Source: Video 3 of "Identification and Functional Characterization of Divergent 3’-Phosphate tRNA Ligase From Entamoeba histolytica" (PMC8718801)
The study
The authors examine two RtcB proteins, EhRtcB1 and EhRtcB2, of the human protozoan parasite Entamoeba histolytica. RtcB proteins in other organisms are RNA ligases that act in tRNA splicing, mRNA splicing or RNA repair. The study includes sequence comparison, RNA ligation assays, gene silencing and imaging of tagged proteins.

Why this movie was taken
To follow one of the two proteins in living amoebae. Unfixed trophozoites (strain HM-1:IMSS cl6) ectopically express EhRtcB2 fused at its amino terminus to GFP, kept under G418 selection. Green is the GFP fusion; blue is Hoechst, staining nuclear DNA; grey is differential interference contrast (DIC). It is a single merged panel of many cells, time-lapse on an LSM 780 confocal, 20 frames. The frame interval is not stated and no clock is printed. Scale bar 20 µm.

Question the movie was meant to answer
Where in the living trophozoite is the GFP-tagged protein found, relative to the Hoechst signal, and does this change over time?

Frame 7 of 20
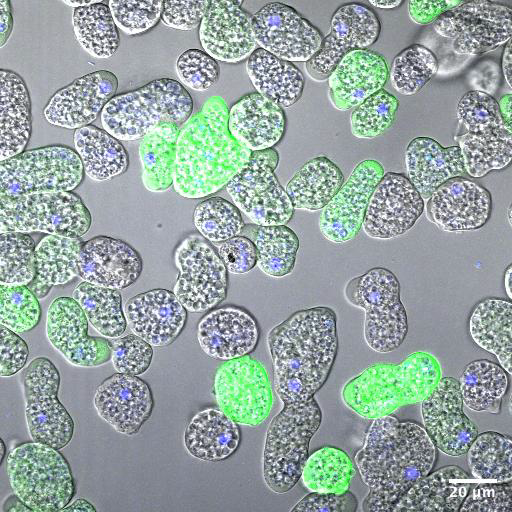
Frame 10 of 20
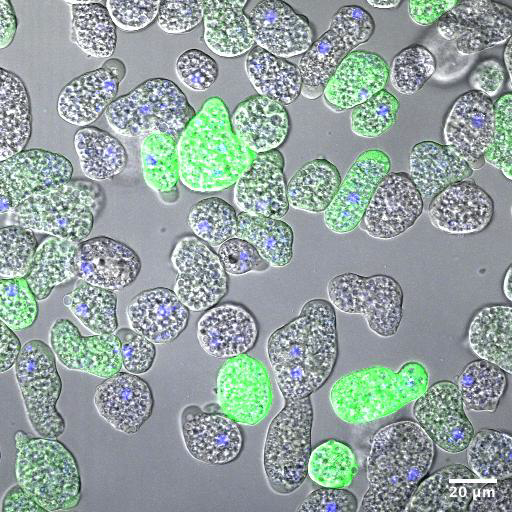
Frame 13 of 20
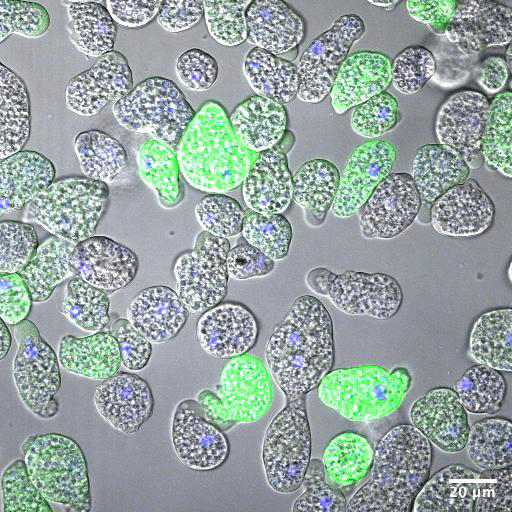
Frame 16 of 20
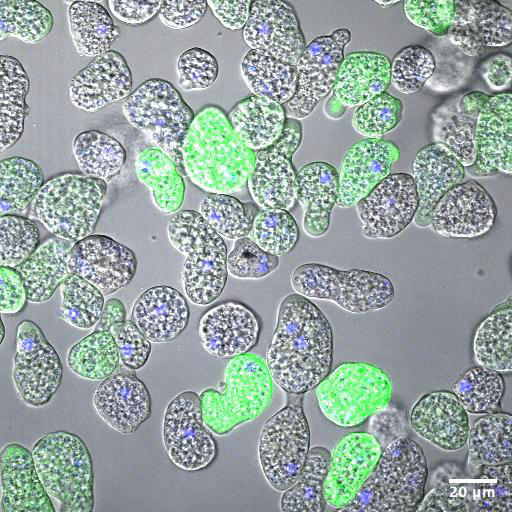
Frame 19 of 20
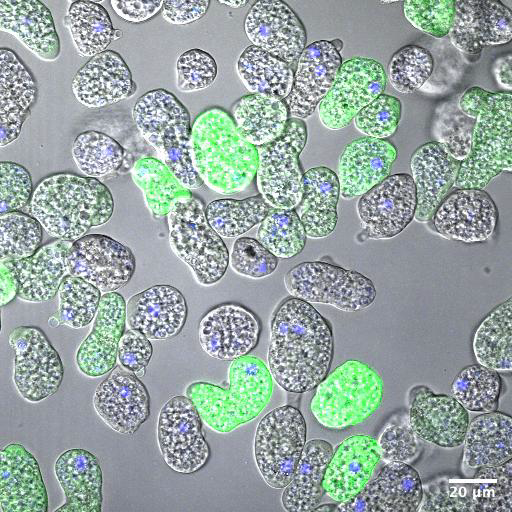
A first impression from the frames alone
A three-nucleus pair draws out into a clear, vacuole-free bridge that thins but does not break. Seen: a broad junction narrows, loses its vacuoles by frame 16 and persists as a short, clear, nearly parallel-sided strand while both bodies round up. The nuclei divide two to one, not evenly. Established: Entamoeba trophozoites can be multinucleate, and cytokinesis can involve pulling on a cytoplasmic bridge. Inference: this could be slow cytokinesis of a multinucleate cell with uneven nuclear sharing, a failed division, or two adherent cells joined by a tether. A partial boundary at frame 1 keeps the last option open. If this is one cell, the bridge sorts cytosol from vacuoles before severing.

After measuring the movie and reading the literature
Amoeba pair pulls out a clear connecting bridge
In one pair of joined amoeba bodies, one with two visible nuclei and one with one, the junction is drawn into a narrow granule-free bridge that has not broken when the movie ends, which fits the irregular, uneven cell division already described for this parasite but does not prove that the pair is one cell.

The test that would settle this, whether cytosol passes between the two bodies, cannot be run on this file. What follows concerns one pair in one of four movies.

Entamoeba histolytica divides untidily: a cell may hold several nuclei and pull itself in two without waiting for them. The first reader saw a pair of nearly GFP-negative bodies whose junction thins to a clear strand. That is confirmed. The waist is about 14 µm at first, falls from about 11 to 6.5 µm over frames 10-18, and then holds to frame 20. Granules leave it: texture in its middle falls from 36-39 grey levels to 12-14, and a clear stretch of about 4 µm opens. Both sides are still visible in frame 20. Two Hoechst spots are seen above and one below, in one optical plane.

Is it one cell? I searched for a dark line across the neck. In 8 of 8 frames from 5 to 12 none stood out from the cell interior; the same search found a real contact between neighbours in 4 of 4 frames. A touching pair in Video_1 also keeps a visible line. Three results speak against. Frames 1-4 are ambiguous, and a bright edge cuts in on the left there. In frames 17-20 each body has a full dark rim across the end of a faint bridge. And the two bodies' similar GFP, 7.0 and 7.3 units on average, is weak evidence, because it varies by up to 3.4 units per frame and 29% of random dim pairs lie within 1.5. I therefore give one dividing cell 70% and two adherent cells 22%. Whether the bridge would sever or be taken back is unknown.

A bright neighbour points at the bridge in frames 14 and 17 but stays about 3-6 µm away and does not cross.

The source paper uses the movie for protein location. Figure 4C seems to show the same field before the bridge forms, with the pair unmarked; the passages read and the supplement do not mention it.

The biology is in print. PMC2659751 filmed 40 divisions in this species, with cytoplasmic bridges, helper cells, uneven nuclear sharing and 8 failures. What is left is a description of one bridge clearing of granules while still broad. Granule-free zones are common in this amoeba's pseudopods, so no new mechanism is needed, and sorting of cytosol from vacuoles is untested.

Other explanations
1) Two adherent cells parting on a tether or overlapping pseudopod: about 22%. For: partial edge in frames 1-3, ambiguous path values in frames 1-4, closed dark rims at both bridge ends in frames 17-20, no measurable bridge GFP (2.8 against 2.9 beside it in frames 17-18), although bodies this dim make that test weak. Against: no line in 8 of 8 frames 5-12, granules in a neck about 11 µm wide. 2) Failed division that would re-fuse, or incomplete fusion: about 6%; 8 of 40 reported divisions re-fused, but no re-widening is seen here. 3) Focus or display artefact: about 2%; body outlines stay sharp and the field is stable. Helper cell: one bright neighbour points at the bridge in frames 14 and 17, about 3-6 µm short, and never crosses by frame 20; helper or crowding cannot be told.

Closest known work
PMC2659751 (opened by passages; its figures and videos not viewed): E. histolytica HM-1:IMSS, live imaging of 40 divisions; constriction at random sites, two halves pulling apart on a thin cytoplasmic bridge; 18 severed alone, 14 with helper cells, 8 not completed and re-fused; nuclei shared unevenly, cells with one, two or four nuclei divide. Same: bridge, uneven nuclei, possible non-completion, nearby cell. Different and left as new: only a visible 2:1 split and a record of granules leaving a still broad bridge, neither of which was described in the passages read. From search abstracts only, not opened: PMC6562445 (midwife cells, Dictyostelium), PMC7349700 (unilateral furrows in multinucleate Dictyostelium), PMC4726151 (multinucleation in E. histolytica), PMC6079502 (cell fusion in E. invadens).

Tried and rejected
Waist width in frames 4-9 (granules confuse the edge fit). Bridge GFP as a continuity test (too dim, display-scaled merge). The frame-7 GFP match as evidence alone: over all frames it is weak. Thresholded Hoechst spots as total nuclei (single plane). Body areas for volume exchange not measured because neighbours touch. Thinning rate: no clock. Searches for bridge, abscission and tether work gave nothing closer than PMC2659751.

